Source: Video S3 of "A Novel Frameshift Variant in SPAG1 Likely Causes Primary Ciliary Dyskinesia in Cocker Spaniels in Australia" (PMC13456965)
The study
Three female Cocker Spaniel littermates had chronic rhinitis/bronchitis from day three of life that resisted standard treatment. The authors examined their respiratory cilia by high-speed video microscopy and electron microscopy, and sequenced genomes from the family to look for a genetic cause.

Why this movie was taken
It is one of four high-speed videos of cilia, apparently one of normal cilia and one from each of the three sick littermates. The videos have no individual captions; by file order this one is probably from sick littermate 80440, but that is not certain. The samples were bronchial and nasal mucosal cells; which site this one came from is not stated. It is a single greyscale panel with black borders, and no fluorescent marker is mentioned. Scale bar 10 µm. There is no printed clock, and the frame rate and playback speed are not given, so real time is unknown.

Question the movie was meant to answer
Do the cilia on these cells move, and if so, how, how fast and where along the ciliated edge?

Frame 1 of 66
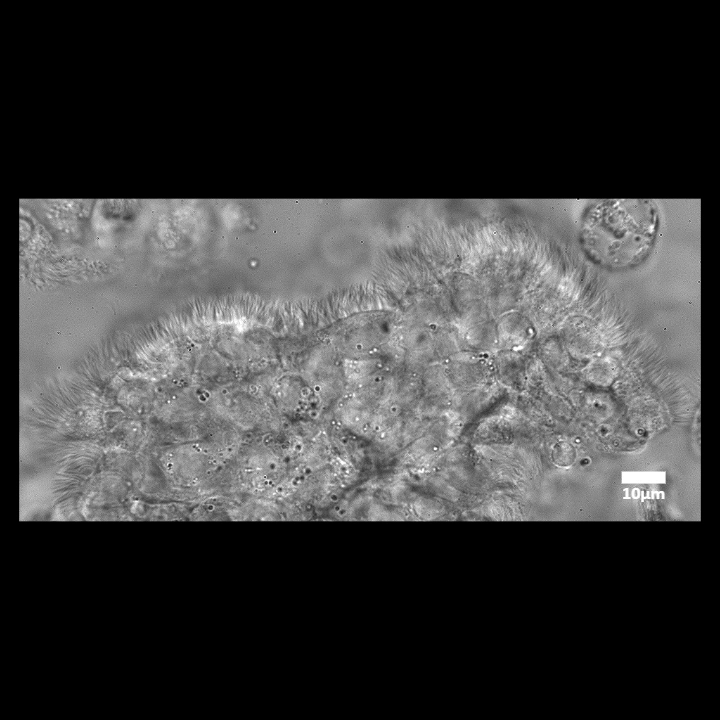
This is a detached sheet of canine airway epithelium, probably brushed off and still joined cell to cell, whose multiciliated cells carry their cilia along the free outer edge. The cilia form an almost continuous fringe roughly 5–7 µm tall, about normal length for airway cilia, so these cells have evidently built and docked many cilia. Refractile granules or droplets lie within the sheet, a rounded cell lies free beside it, and a second ciliated fragment lies nearby, partly out of focus.

In healthy airways, dynein arms on the axoneme's outer doublets use ATP to slide neighbouring microtubules, and the axoneme's links and regulatory complexes turn that sliding into a bend. Each cilium makes a fast power stroke and a curled recovery stroke, typically around ten times a second, and neighbours beat in waves that move mucus. If this machinery fails, mucus and bacteria stay, which would fit rhinitis and bronchitis from the third day of life.

The movie asks whether these cilia beat. Here most stand nearly straight and fan outward with the curve of the edge, with no obvious wave of bent groups. That could mean stillness, but a short exposure can freeze beating cilia too, so one frame cannot decide. Nor can normal length exclude a motor defect, because cilia lacking dynein arms often grow normally.

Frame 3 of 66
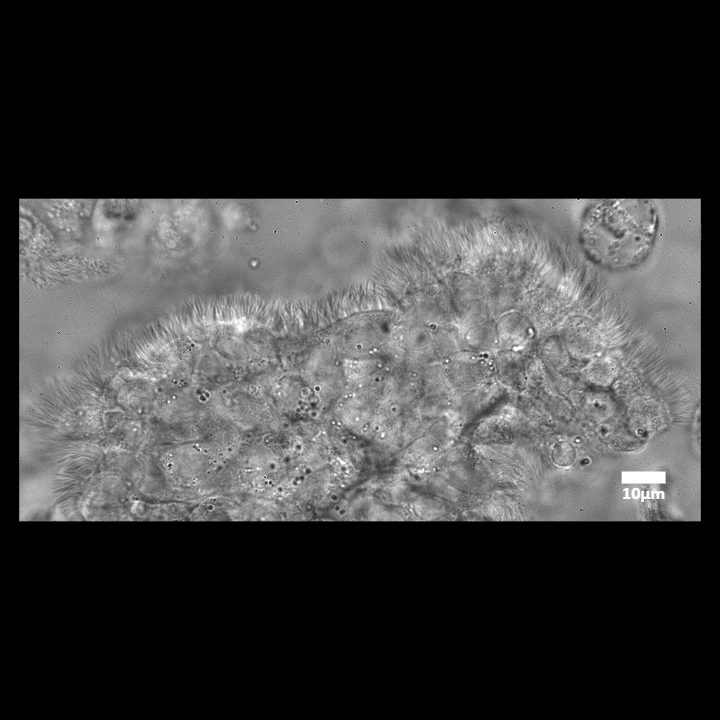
The cilia make no visible stroke over these three frames. Along the left shoulder of the sheet, individual shafts keep the same tilt, spacing and tip position. In a beating fringe, cilia sit at different phases, so at any moment some should be in the fast power stroke, when the tip sweeps several micrometres within a few hundredths of a second. None is caught doing so here, which leans towards stillness.

The fluid around the sheet does move slightly. The neighbouring fragment shifts by about 0.3 µm toward the side of the free cell, and a small rounded particle between the fragments and a loose piece beyond the far end of the sheet, about 150 µm away, shift the same way. The fragment's cilia go with its body and keep their pose, so they are being carried, not bending. A push shared over such a distance more probably comes from the whole chamber than from nearby cilia. The tiny dark specks off the tips stay fixed meanwhile, so they are probably on the glass or optics.

The limit is time: if the camera ran at several hundred frames per second, this interval covers only a small part of one beat, so a pause or slow beating remains possible. Whether dynein is failing to drive sliding cannot yet be judged.

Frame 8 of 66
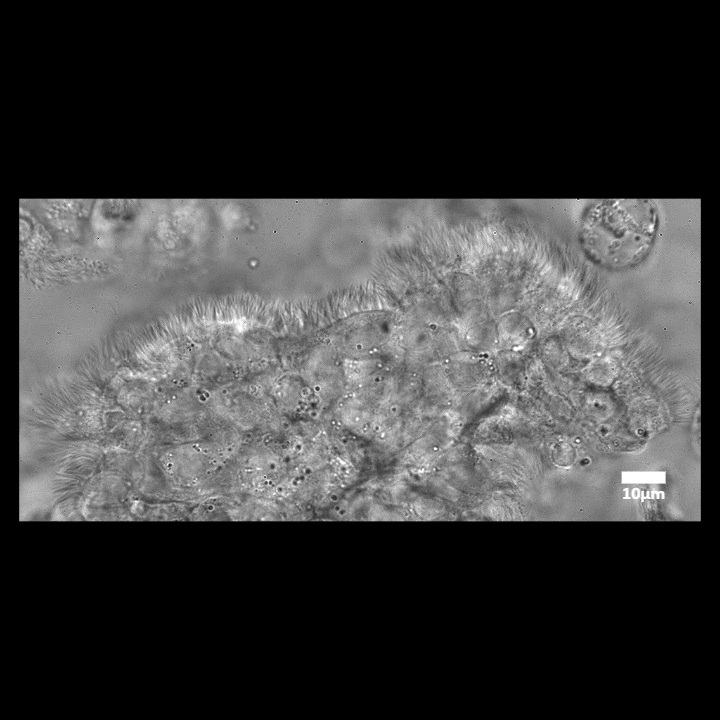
The cilia again make no stroke: over five more frames, shafts on the left shoulder keep their tilt and tip position, and no bend travels along the fringe. The neighbouring fragment swings back by about 0.4 µm, and the fluid particle returns with it, so the loose material is rocking to and fro, not drifting away. The fragment's cilia ride along without changing pose.

Because lack of bending is shared by many cells in two separate pieces, its cause is probably common to them all rather than damage to one cell. An inherited motor defect would fit, but so would cooling or ATP loss after sampling, and these frames cannot separate them.

The nearly straight pose fits axonemes in which sliding is not being turned into bending, since the microtubules' own stiffness then tends to straighten the shaft. The unknown frame rate still leaves very slow or intermittent beating open.

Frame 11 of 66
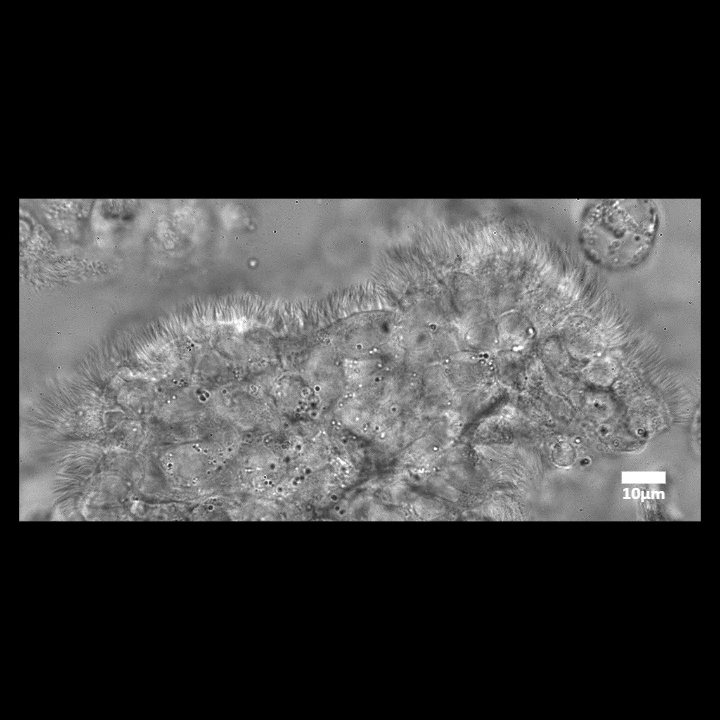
The cilia stay unbent through these three further frames: along the left shoulder the same shafts keep their tilt and spacing from base to tip. The neighbouring fragment continues its swing back by nearly 0.2 µm, but as one piece, with its cilia keeping their pose. Neither a whole-shaft sweep nor a small twitch confined to the tips stands out. That matters because some motor defects known from other work leave a stiff, low-amplitude flicker rather than complete arrest.

Sampling once per beat could in principle make moving cilia look frozen, but that is unlikely here. Cilia on separate cells would all have to match the camera's rate, and they would be caught at different phases of the stroke, with some strongly bent. Instead, most in-focus shafts are nearly straight. The stillness therefore probably reflects axonemes producing little or no bending, although slow or intermittent beating is not excluded and the cause remains unresolved.

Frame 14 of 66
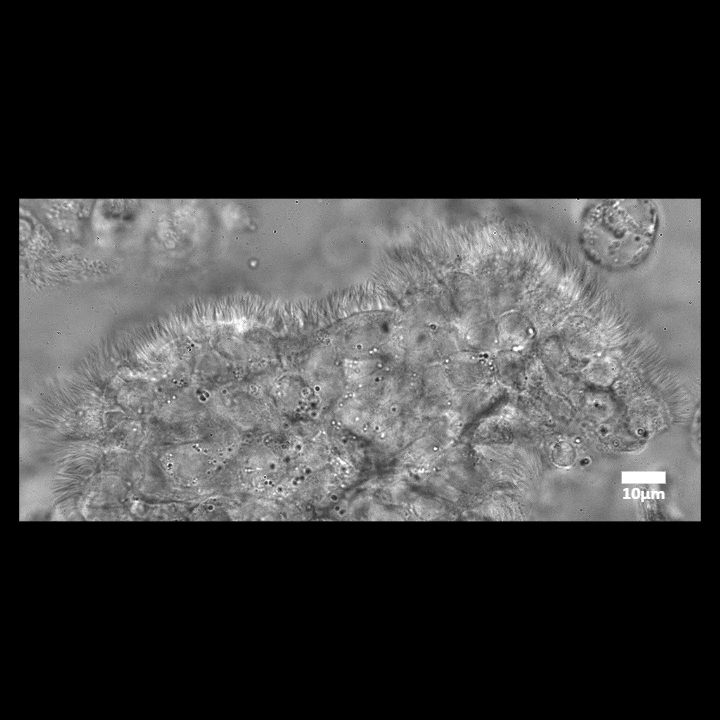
The cilia of the main sheet did not visibly change over these three frames: shafts along the left shoulder keep their tilt and spacing. The neighbouring fragment now moves about 0.2 µm toward the free cell again, and the fluid particle moves with it, so the rocking has reversed once more. The fragment's cilia keep their pose relative to its body. The evidence for little or no bending now covers a slightly longer stretch, but the unknown frame rate still leaves slow or intermittent beating open.

The main fringe also helps judge cilia that are hard to see. An active patch just out of focus would drag fluid and should make the quiet cilia beside it sway strongly at the beat. The shoulder's tips instead stay in place to within less than about 0.1 µm, even while loose material rocks, so strong beating right beside them is unlikely. Heat alone would not be expected to move these tips visibly, because an axoneme is stiff enough that its thermal wobble at this length is probably only tens of nanometres. Motionless shafts are thus what inactive but intact axonemes should look like, whether the cause is inherited or acquired.

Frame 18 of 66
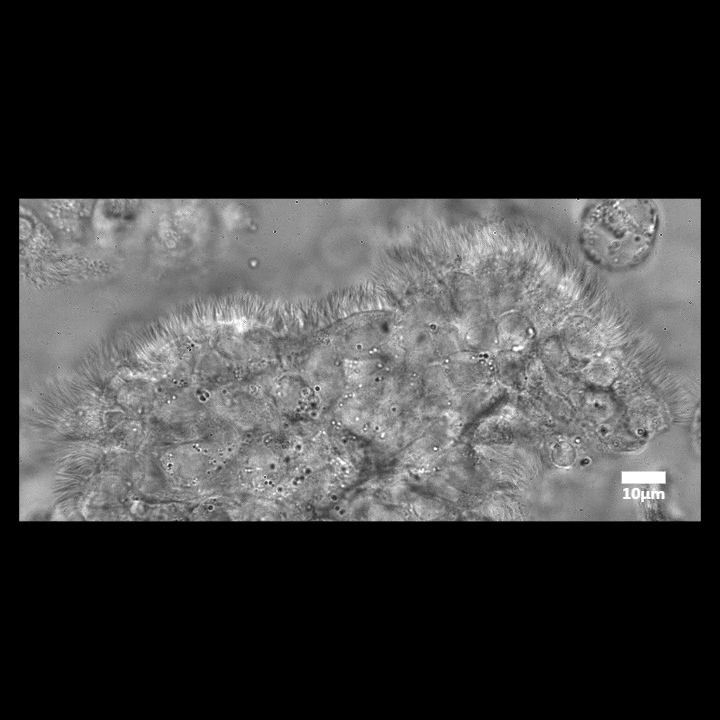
The cilia again make no visible stroke. Through these four frame steps, shafts along the left shoulder keep their tilt and tip position, so the axonemes still show little or no bending. The neighbouring fragment swings about a quarter of a micrometre further toward the free cell, carrying its cilia unbent.

The rounded free cell beside the fringe gives a separate check on what the cilia are doing to the fluid. Its granules keep the same arrangement and orientation, and it shifts by no more than about a tenth of a micrometre, so it is neither carried away nor turning. Beating airway cilia typically drive nearby fluid at tens of micrometres per second or more, and the shear usually carries or spins a loose cell this close. Its near stillness supports a lack of propulsion, which in the airway would leave mucus uncleared. It is not proof, because the cell may be partly stuck to the glass, which would also explain why it rocks less than the fragment, and the time covered may be very short. Slow or intermittent beating, and the choice between an inherited and an acquired cause, remain open.

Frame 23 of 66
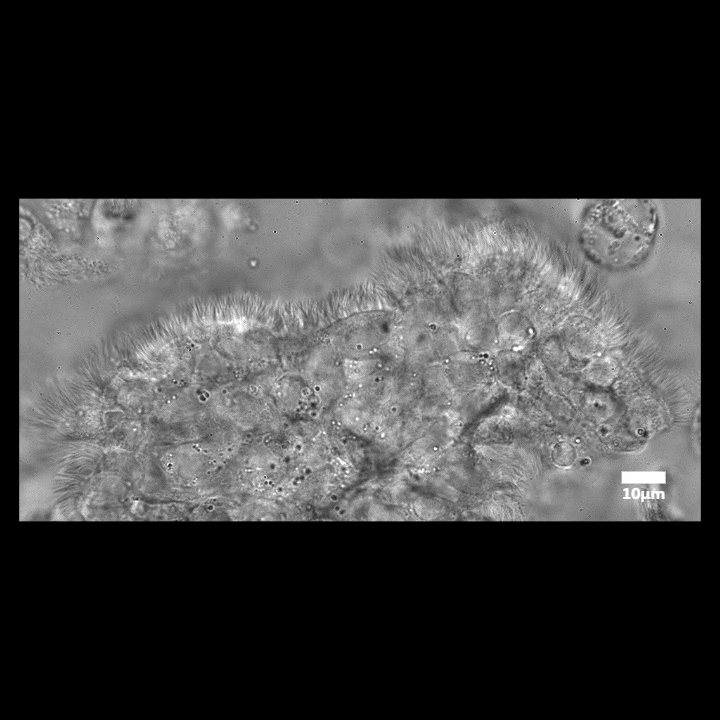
The cilia stay unbent over these five frame steps: the shafts on the left shoulder keep their tilt and spacing. No wave, stroke or tip flicker appears, so the axonemes still show little or no bending. The neighbouring fragment turns round in its rocking and ends nearly 0.2 µm back, with its cilia keeping their pose on the moving piece.

The granules inside the epithelial cells also keep their arrangement, which cautions against reading too much into the stillness. In living cells, small granules usually jiggle and are now and then carried along microtubules by other motors, over seconds. Their stillness could mean only that the frames span a fraction of a second, or that they are held in dense cytoplasm. It could also mean that the cells are cold, short of ATP or dead, which would stop the cilia without any inherited fault. The movie therefore supports immotility more strongly than it supports any particular cause.

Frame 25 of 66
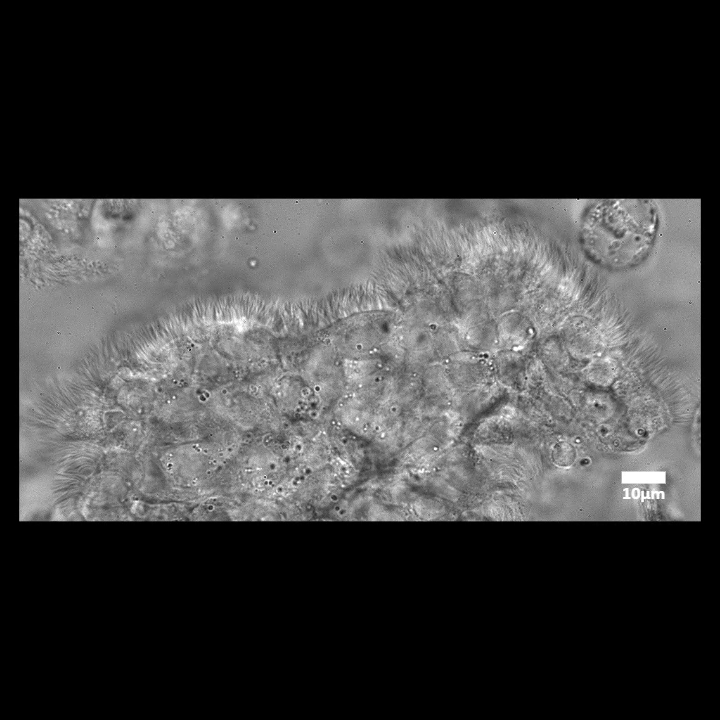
The cilia made no visible stroke across these two frame steps: the shafts along the left shoulder keep their tilt, spacing and tip position. The neighbouring fragment moves about 0.2 µm away from the free cell, and its cilia go with it as part of a rigid piece. The axonemes still show little or no bending.

Their resting shape says a little about how they might have stopped. In sperm flagella, sudden ATP removal can lock dynein onto its neighbouring microtubule and freeze the bends in place, a state called rigor. Most in-focus cilia here are nearly straight, so a sudden rigor arrest in mid-beat looks unlikely. Slow ATP loss can let an axoneme relax and straighten before it stops, however, so gradual energy failure after sampling still fits, as does an inherited lack of working motors. Slow or intermittent beating also remains open, because two more steps add very little time.

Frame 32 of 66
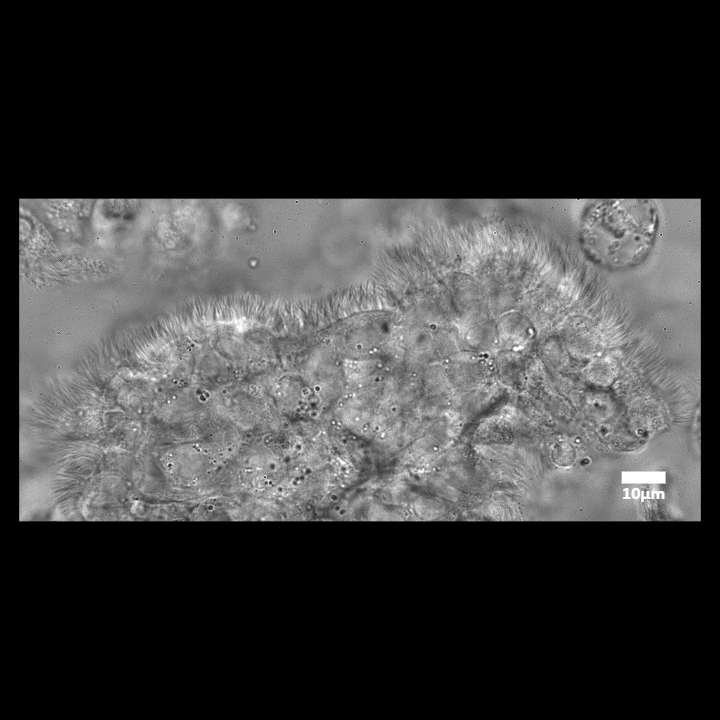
The cilia still make no visible stroke across these seven frame steps, the longest stretch compared so far. Shafts along the left shoulder keep their tilt, spacing and tip position, so the axonemes still show little or no bending. The neighbouring fragment rocks again and ends about 0.2 µm nearer the free cell, with its cilia unbent.

The main sheet gives a mechanical check of its own. A cilium that pushes on fluid is pushed back through its basal body, and in airway samples a strongly beating edge often makes the cell border tremble. Here the cell borders just beneath the fringe and the granules deeper in the sheet stay in place, so no such reaction force shows. This is supporting evidence only, because a sheet this large may be too heavily loaded or too firmly stuck to the glass to move. The fragment's rocking is not good evidence for ciliary force either, because the fluid particle and a loose piece about 150 µm away move with it. The cause of the stillness, and very slow or intermittent beating, remain open.

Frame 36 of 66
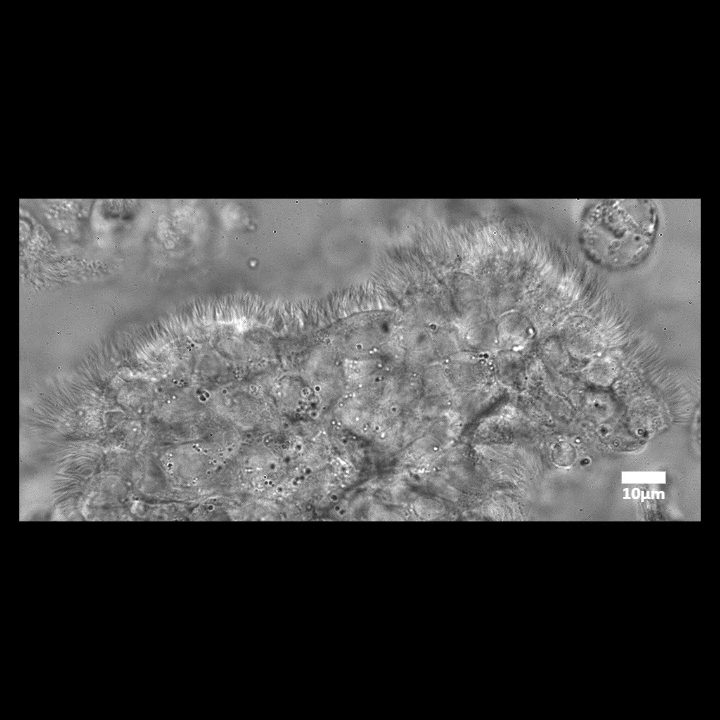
The cilia made no visible stroke over these four frame steps: shafts along the left shoulder keep their tilt and tip position. The axonemes still show little or no bending. The neighbouring fragment swings back about 0.3 µm, away from the free cell, and the small rounded particle in the fluid follows by about 0.1 µm. The fragment's cilia keep their pose on the moving piece.

Immotility also limits what this fringe can tell us about cell polarity. In other multiciliated tissues, flow helps align ciliary beating during development [PMC7790191], so cilia that have never beaten may point their strokes in disordered directions. The outward fan here mainly follows the curved edge and does not show beat direction; that would need a visible stroke or electron microscopy of the basal feet and central pairs. These frames therefore cannot separate never-motile cilia from cilia that stopped after sampling, and slow or intermittent beating remains possible.

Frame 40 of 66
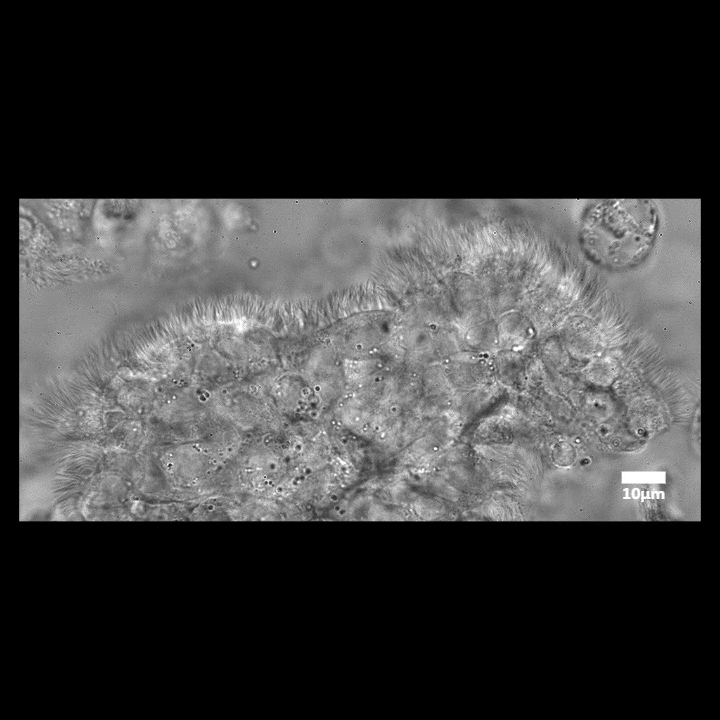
The cilia still make no visible stroke, but the loose material around the sheet makes a larger swing. The neighbouring fragment shifts by nearly half a micrometre toward the side where the free cell lies, and the small rounded particle in the fluid goes about 0.2 µm the same way, while the main sheet's granules stay in place. The loose piece beyond the far end of the sheet moves in step. The fragment's cilia move together with their poses kept, so this is displacement of the whole piece rather than bending of axonemes.

The direction has reversed several times so far, so this is another half of a passive rocking, not the start of a steady creep. Vibration or sloshing of the fluid under the coverslip would move separate pieces together like this, whereas local beating should show as repeated shaft motion with shear close to the active cells. The main sheet is probably held by the glass. Rocking without ciliary bending supports immotility, but not a particular cause.

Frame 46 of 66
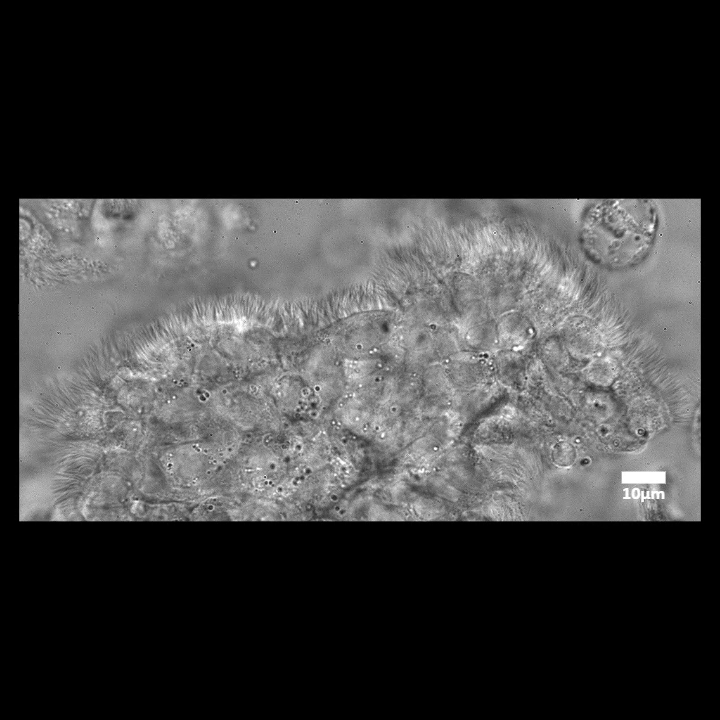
The cilia still make no visible stroke over these six frame steps. Shafts on the left shoulder keep their tilt, spacing and tip position, and no beating patch stands out elsewhere along the in-focus edge, so the axonemes show little or no bending wherever the fringe can be judged.

That uniformity says something about cause. In other airway studies, damage from chronic infection or inflammation is usually patchy, with shed or shortened cilia beside cells that still beat. This fringe is dense, of normal length and still throughout, so local inflammatory injury alone is a less likely explanation. A fault shared by all the cells, such as an inherited motor defect, fits better, but loss of ATP or cell death across the whole sample would look the same.

The neighbouring fragment and the fluid particle reach the end of their swing and come back, the fragment by about 0.3 µm. This is rocking, not steady flow. Slow or intermittent beating remains possible.

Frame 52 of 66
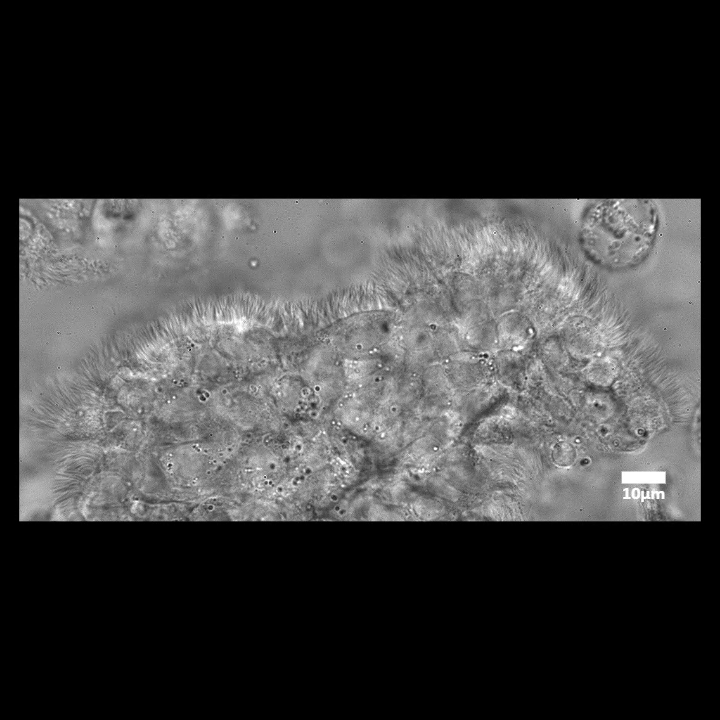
The cilia made no visible stroke over these six frame steps: shafts along the left shoulder keep their tilt and tip position. The neighbouring fragment finishes one swing and starts the next, ending about 0.2 µm nearer the free cell, with the fluid particle in step. Its cilia keep their pose on the moving piece.

If the fault is inherited, this pattern hints at its kind. In other work on primary ciliary dyskinesia, cilia that lose both outer and inner dynein arms, often because the arms are not assembled in the cytoplasm, are usually immotile. Central-pair and radial-spoke defects more often leave rotating or reduced-amplitude beating, and some dynein defects leave a small, stiff flicker [PMC11171568]; neither appears here. A broad loss of sliding force is therefore my better guess than faulty control of it, but these classes overlap. ATP loss or cell death would look the same, and slow or intermittent beating remains possible.

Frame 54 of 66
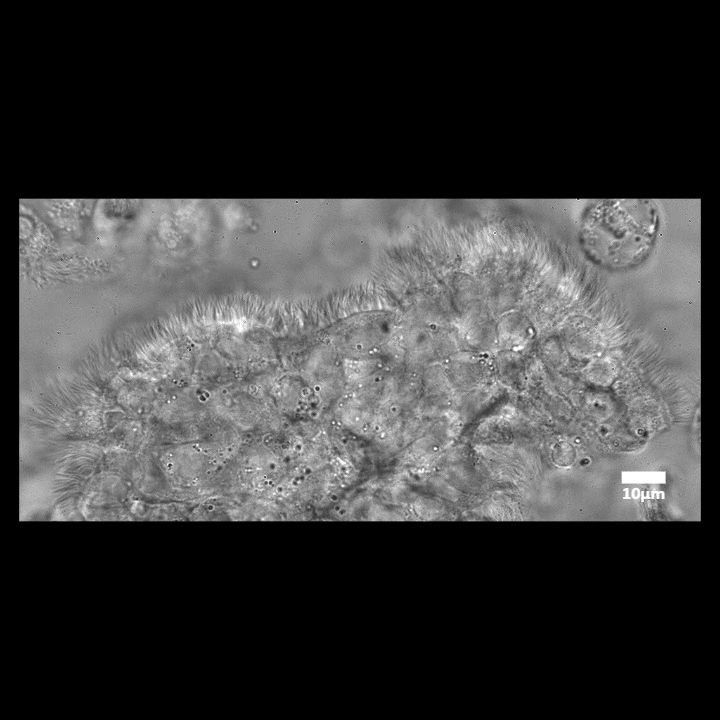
The cilia made no visible stroke across these two frame steps: shafts along the left shoulder keep their tilt, spacing and tip position, so the axonemes still show little or no bending. The neighbouring fragment moves about 0.3 µm toward the free cell, and the small particle between the fragments goes nearly 0.2 µm with it. This is again carriage by rocking fluid, since the fragment's cilia do not change pose.

If the cilia were equally still in the dog, mucus would have to be cleared by cough, sneezing and airflow. In human primary ciliary dyskinesia, cough partly compensates in the large bronchi, but the nose and smaller airways rely more on cilia, so secretions and bacteria build up there from birth. That would fit early rhinitis and bronchitis resisting standard treatment, since drugs do not restore the missing transport. This link remains an inference, because stillness acquired after sampling, and slow or intermittent beating, are not excluded.

